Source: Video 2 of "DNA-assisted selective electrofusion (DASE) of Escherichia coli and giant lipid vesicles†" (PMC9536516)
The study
The authors test ways of using an electric pulse to merge giant spheroplasts (E. coli HST08 stripped of outer membrane and cell wall, then enlarged in penicillin G) with giant DOPC lipid vesicles. They compare a standard method with one using membrane-anchored DNA.

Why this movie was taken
It is an example of the standard method, NSE (non-selective electrofusion), without DNA constructs. An AC field (1.9 MHz, 4 V RMS) first lines objects up in chains; then a DC pulse (50 µs, 600 V/mm) is applied, at or just after 0 s in comparable experiments. Red: FM4-64, spheroplast cytoplasmic membrane. Blue: SYTO41, spheroplast nucleoid. Green: TopFluor cholesterol, vesicle membrane. Single-panel spinning-disk confocal view, apparently 100× objective (field about 67 µm). The printed clock runs from 0.00 to 6.12 s, about 0.34 s per frame if evenly spaced. Scale bar 5 µm.

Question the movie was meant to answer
What happens to the membranes and genetic material of neighbouring spheroplasts and vesicles around the DC pulse?

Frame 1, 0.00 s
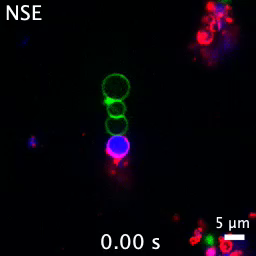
Electrofusion is being tested here between a living-derived compartment and synthetic ones. A giant *E. coli* spheroplast, bounded only by its cytoplasmic membrane, sits at the end of a chain of three cell-free DOPC vesicles. The AC field polarizes such bodies, and their induced dipoles pull them into chains along the field, which fits this straight row. A 600 V/mm pulse could in principle charge membranes of this size (about 4–7 µm across) to roughly 2–3 V at the poles facing the field, above the ~1 V at which bilayers typically porate [PMC4938614]. Those poles are also the contacts, so pores in apposed membranes may join and merge lipids and contents.

For now the compartments remain separate. TopFluor cholesterol outlines each vesicle, and the two smaller vesicles share a flattened, brighter contact, as expected from two pressed bilayers. SYTO41 fills most of the spheroplast, suggesting nucleic acid spread through the enlarged cell, though dye binding to RNA or saturation could exaggerate this; the vesicle lumens lack it. FM4-64 marks the spheroplast's edge, thickest away from the vesicles, where membrane fragments cling, probably debris from lysed neighbours. A lipid clump lies beside the upper vesicle junction. Touching has not yet produced visible mixing.

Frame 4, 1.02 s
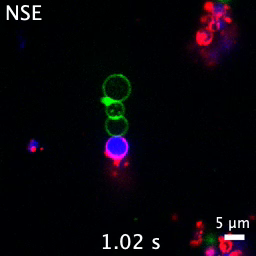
The four compartments stay joined end to end but unfused for about a second, so close contact alone is not enough to merge them. The AC field, if still on, holds the bilayers together, but hydration repulsion and the cost of bending lipids into a fusion stalk probably keep them apart. An open fusion neck between giant vesicles would probably widen visibly within this time, although merging has taken several seconds under repeated weak pulses [PMC11164401]; every contact here remains closed. TopFluor cholesterol has not spread around the spheroplast, nor FM4-64 around the vesicles, arguing against lipid continuity.

SYTO41 stays inside the spheroplast, whose size is unchanged, so its membrane has not burst, though small resealing pores would be invisible. Nothing here marks the DC pulse: it may not have fired yet, or may have produced only transient pores. The smallest vesicle's grainy interior resolves into TopFluor-bearing specks that shift between frames, probably tiny enclosed vesicles diffusing in its lumen.

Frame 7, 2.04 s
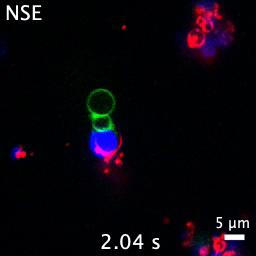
The spheroplast has probably just fused with the vesicle touching it, and the trigger falls at about 1.70 s. In that frame TopFluor cholesterol and FM4-64 still show the resting chain, but SYTO41, apparently exposed last, has jumped sideways by about 1.7 µm, and its body has grown from about 6.0 to 6.5 µm. Debris far away jumps too, so the offset is field movement caught by sequential imaging, not leaking DNA. The DC pulse probably fired between those exposures; most comparable experiments in this series respond by 2.04 s on the same clock. By 2.04 s the adjacent vesicle is gone as a separate ring, the chain has closed up, and SYTO41 fills about 7.3 µm, near the 7.6 µm expected if two similar spheres pool their volumes.

That growth argues against the vesicle simply bursting, and a collapsing fusion neck could drive contents across faster than chromosomes diffuse. Lipid mixing is less clear: TopFluor lies only beside the remaining vesicles, whereas a DNA-assisted fusion from the same study shows it around the product at once. Bursting beside a spheroplast that swelled through its own pores therefore remains possible. The smallest vesicle, pressed against the product, keeps a distinct boundary.

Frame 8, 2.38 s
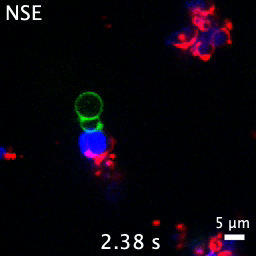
The fused product holds its new size while the smallest vesicle beside it is squeezed. The SYTO41 body averages about 7.4 µm across, slightly longer along the chain, so the enlargement was not a one-frame effect and no large leak has followed. The smallest vesicle, already flattened from about 4.2 to 3.7 µm along the chain by 2.04 s, now measures 3.4 µm, its upper wall pushed inward by the larger vesicle, which stays round. The larger vesicle is therefore probably under higher tension, while the smaller one has spare membrane or is losing volume, perhaps through pores. TopFluor lipid on its flank gathers into a tighter lump, possibly shed membrane. TopFluor still separates this vesicle from the SYTO41 body, so they have not clearly merged.

The product's FM4-64 rim has dimmed to about half its level at 1.70 s, while clustered spheroplasts have not dimmed. Unlabelled vesicle lipid entering the cell membrane could dilute the dye so, as could the unfolding of spare membrane; drift blurs the rim too. Beyond the debris at the chain's far end, a grainy SYTO41 body about 5 µm wide appears without an FM4-64 rim, perhaps a nucleoid freed from a broken spheroplast, or a cell coming into focus.

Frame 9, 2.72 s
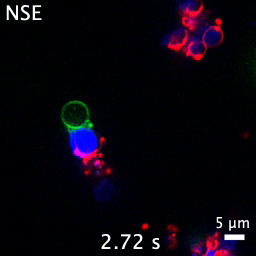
The smallest vesicle loses its separate lumen within this 0.34 s, having either fused with the SYTO41-filled product or collapsed between its neighbours. The chain shortens by about 2.3 µm from centre to centre as the large vesicle closes on the product, too much for the slight focus change to explain. TopFluor cholesterol persists as a crumpled collar and flank lump, probably excess membrane left once the enclosed volume had gone.

SYTO41 now meets TopFluor at the product's broadened shoulders, but its body does not measurably grow, going from about 7.8 × 7.0 to 7.7 × 7.15 µm (along × across the chain). Full volume pooling would add only about 6% to the diameter, roughly 0.4 µm, and even that is missing. Much of the small vesicle's fluid has therefore probably escaped through pores or a rupture, although partial fusion is not excluded. TopFluor still has not spread around the product, so lipid mixing remains unproven. The large vesicle stays round and SYTO41-free, showing that its own membrane has kept or regained its barrier.

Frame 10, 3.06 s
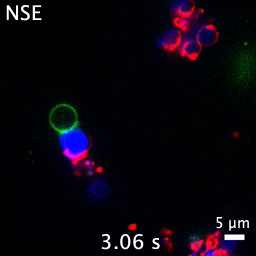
The SYTO41-filled body settles against the last vesicle, as remnants of the smallest vesicle clear from between them. TopFluor cholesterol's crumpled collar and flank lump have tightened into a compact bright seam with a short tail, and the centres move only about 0.4 µm closer, far slower than the collapse just before. Membrane tension probably drives this settling. TopFluor in the optical plane is now about 40% lower than at 1.70 s, although the last vesicle's own ring has not dimmed. Most lipid from the two lost vesicles has therefore not gathered at the seam; it may have been shed, moved out of the focal plane, or entered the cell membrane where FM4-64 might quench it.

SYTO41 keeps its size, about 7.7 µm along the chain and 7.0 µm across, with its squared shoulders softened, so there is no sign of a large leak. FM4-64 traces a faint arc along one flank, about a third as bright as before the change, but remains strongest at the far end. Without a TopFluor ring around this body, lipid mixing is still unproven. The large vesicle stays about 7 µm wide and free of SYTO41, so even this close contact has not opened a visible passage between them.

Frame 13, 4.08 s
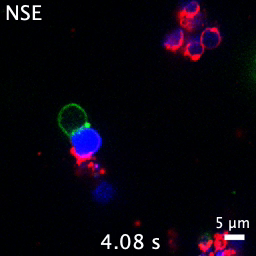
The last vesicle stays separate but loses its round shape as its contact with the SYTO41-filled body spreads. It keeps its sphere until 3.74 s, then by 4.08 s draws out into a dome whose straightened side leads down to a broad seam. A tense sphere of fixed volume resists this, so it has probably gained slack by losing some volume or taking up loose lipid. Adhesion, dipole attraction or early hemifusion could then pull it in; a tilted view might exaggerate the shape. TopFluor cholesterol gathers into a bead at the seam's shoulder, probably the earlier lipid tail retracting.

No open passage is evident: TopFluor still spans the contact, though patchily, and the vesicle's lumen lacks SYTO41. The SYTO41 body rounds up, widening across the chain from about 7.0 to 7.6 µm with its length unchanged, though focus could contribute. FM4-64 now follows its flank closely, and nearby spheroplasts realign too, supporting imaging lag as the cause of the earlier offset. TopFluor still forms no clear ring around this body.

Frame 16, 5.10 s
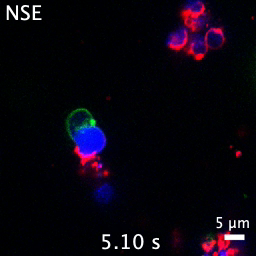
The last vesicle is now being drawn steadily down onto the SYTO41-filled body, probably as membranes join or adhere across a widening contact. Its exposed dome and the whole pair each shorten by about 2 µm over the second, while the SYTO41 body grows only slightly, averaging about 7.6 to 7.75 µm, and bulges into the vesicle's base. So small a gain can hold only part of the fluid leaving the dome, so some probably escapes outward through pores. A restricted pore, hemifusion or wrapping by slack membrane fits this slow pace, though electrofusing vesicles have also taken seconds to merge under repeated pulses [PMC11164401].

The barrier at the seam is becoming less certain. TopFluor cholesterol changes there from a broad line to a patchy haze. From 4.42 s faint SYTO41 rises in the vesicle's lumen, first near the contact and by 5.10 s up to the dome's top, while glare beside the body stays constant. This is probably the first passage of nucleic acid or dye, though overlap of the two bodies in depth is not excluded. TopFluor is continuous with the body along one flank and now also forms a faint rim on the other, about a fifth as bright as the vesicle's ring and absent from clustered spheroplasts. That suggests lipid spreading from the seam, by mixing or by wrapping. The bead persists.

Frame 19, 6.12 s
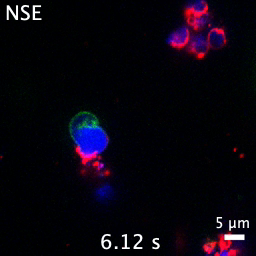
The last vesicle continues to merge with or collapse onto the SYTO41-filled body, but more slowly, and the movie ends with the pair still two-lobed. Its outer wall sinks by about 1.2 µm, against 2 µm in the previous second, while the body grows only from about 7.75 to 8.1 µm on average. The vesicle is still losing more volume than the body visibly gains.

SYTO41 in the vesicle's lumen roughly doubles near the dome's top and becomes almost even from seam to top. Meanwhile the body's own SYTO41 drops slightly from saturation, although other SYTO41-stained spheroplasts nearby do not dim. Because SYTO dyes fluoresce weakly unless bound, this probably means some nucleic acid has entered through a restricted opening, although overlap in depth is not excluded. The sharp brightness step at the seam, at least fourfold, argues against free mixing.

The TopFluor cholesterol bead persists to 5.44 s, then by 5.78 s gives way to a patchy haze above the seam. Its lipid may have spread into folded membrane, or the bead may have rotated out of focus. TopFluor still follows one flank of the SYTO41 body and faintly rims the other, but FM4-64 concentrates at the far end, so lipid mixing is at most partial or slow.

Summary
A giant spheroplast, bounded only by its cytoplasmic membrane, appears to absorb or collapse a row of cell-free DOPC vesicles one at a time. Known theory says the AC field draws polarized bodies into chains, and the DC pulse porates membranes where they touch, so facing pores can join. All four compartments stayed separate through 1.36 s. At 1.70 s the last-exposed signal, SYTO41, had already jumped with the whole field and grown slightly, so the pulse probably fired during that frame. By 2.04 s the adjacent vesicle was gone and the SYTO41 body had widened from about 6.0 to 7.3 µm. The smallest vesicle was squeezed, then lost its lumen by 2.72 s without measurably enlarging the body. The largest stayed round until 3.74 s, deformed by 4.08 s, and sank onto the body over the next two seconds. Faint SYTO41 rose within it from 4.42 s and was nearly even across its lumen at 6.12 s. The first step suits an open fusion neck, the second collapse or partial fusion, and the slow last one a restricted pore or hemifusion. The pair was still two-lobed at the end.

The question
The movie answers it partly. After the probable pulse, neighbouring vesicles lose their separate boundaries in sequence (2.04 and 2.72 s). The SYTO41-labelled material occupies a larger body, about 8.1 µm by 6.12 s, with most of the growth in the first step. This favours fusion with retention of the genetic material for the first vesicle; for the second, volume was probably lost. SYTO41 in the last vesicle suggests transfer, since the body's own signal fell slightly while other stained spheroplasts nearby did not dim, though overlap in depth could contribute. Membrane mixing is incomplete: TopFluor cholesterol never forms the bright ring seen at once in a DNA-assisted fusion of the same study. Only a faint rim on the body's flanks appears from about 4.4 s. FM4-64 on the free flank falls to about a third by 3.06 s, as dilution by vesicle lipid would do, but unfolding of spare membrane could look similar. One optical plane and an unmarked pulse prevent a firm distinction from partial collapse or hemifusion.

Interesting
1. Vesicles disappeared in order outward from the spheroplast over seconds, although the pulse lasts 50 µs. Long-lived pores, or easier fusion at bacterial membrane than between DOPC bilayers, could explain this. Confidence in the order: fairly high; in the cause: low. Test with pulse-synchronized high-speed imaging and vesicle-only chains.

2. About 40% of the TopFluor in the optical plane was gone by 3.06 s, and little of it appeared around the enlarged body, while a sharp SYTO41 step persisted at the final seam. Shed lipid, quenching by FM4-64, or hemifusion might explain the first; a restricted pore or a cohesive nucleoid the second. Confidence: moderate for the pattern, low for the cause. Test with separate channels, z-stacks, FRAP across the seam, an FM4-64-free control, and soluble GFP beside a labelled nucleoid protein.

3. Clustered spheroplasts nearby kept separate FM4-64 boundaries from 2.72 to 6.12 s, one of them only as an open crescent. Beyond the chain's far end a SYTO41 body without an FM4-64 rim appeared from 2.38 s. Membrane proteins, debris or poorly aligned contacts may resist fusion, and the rimless body may be a nucleoid freed by a broken cell, unless it only drifted into focus. Confidence: moderate that the clustered cells stayed separate, low on the rest. Test by scoring fusion against contact angle, with and without protease treatment, and by adding a membrane-impermeant DNA dye.

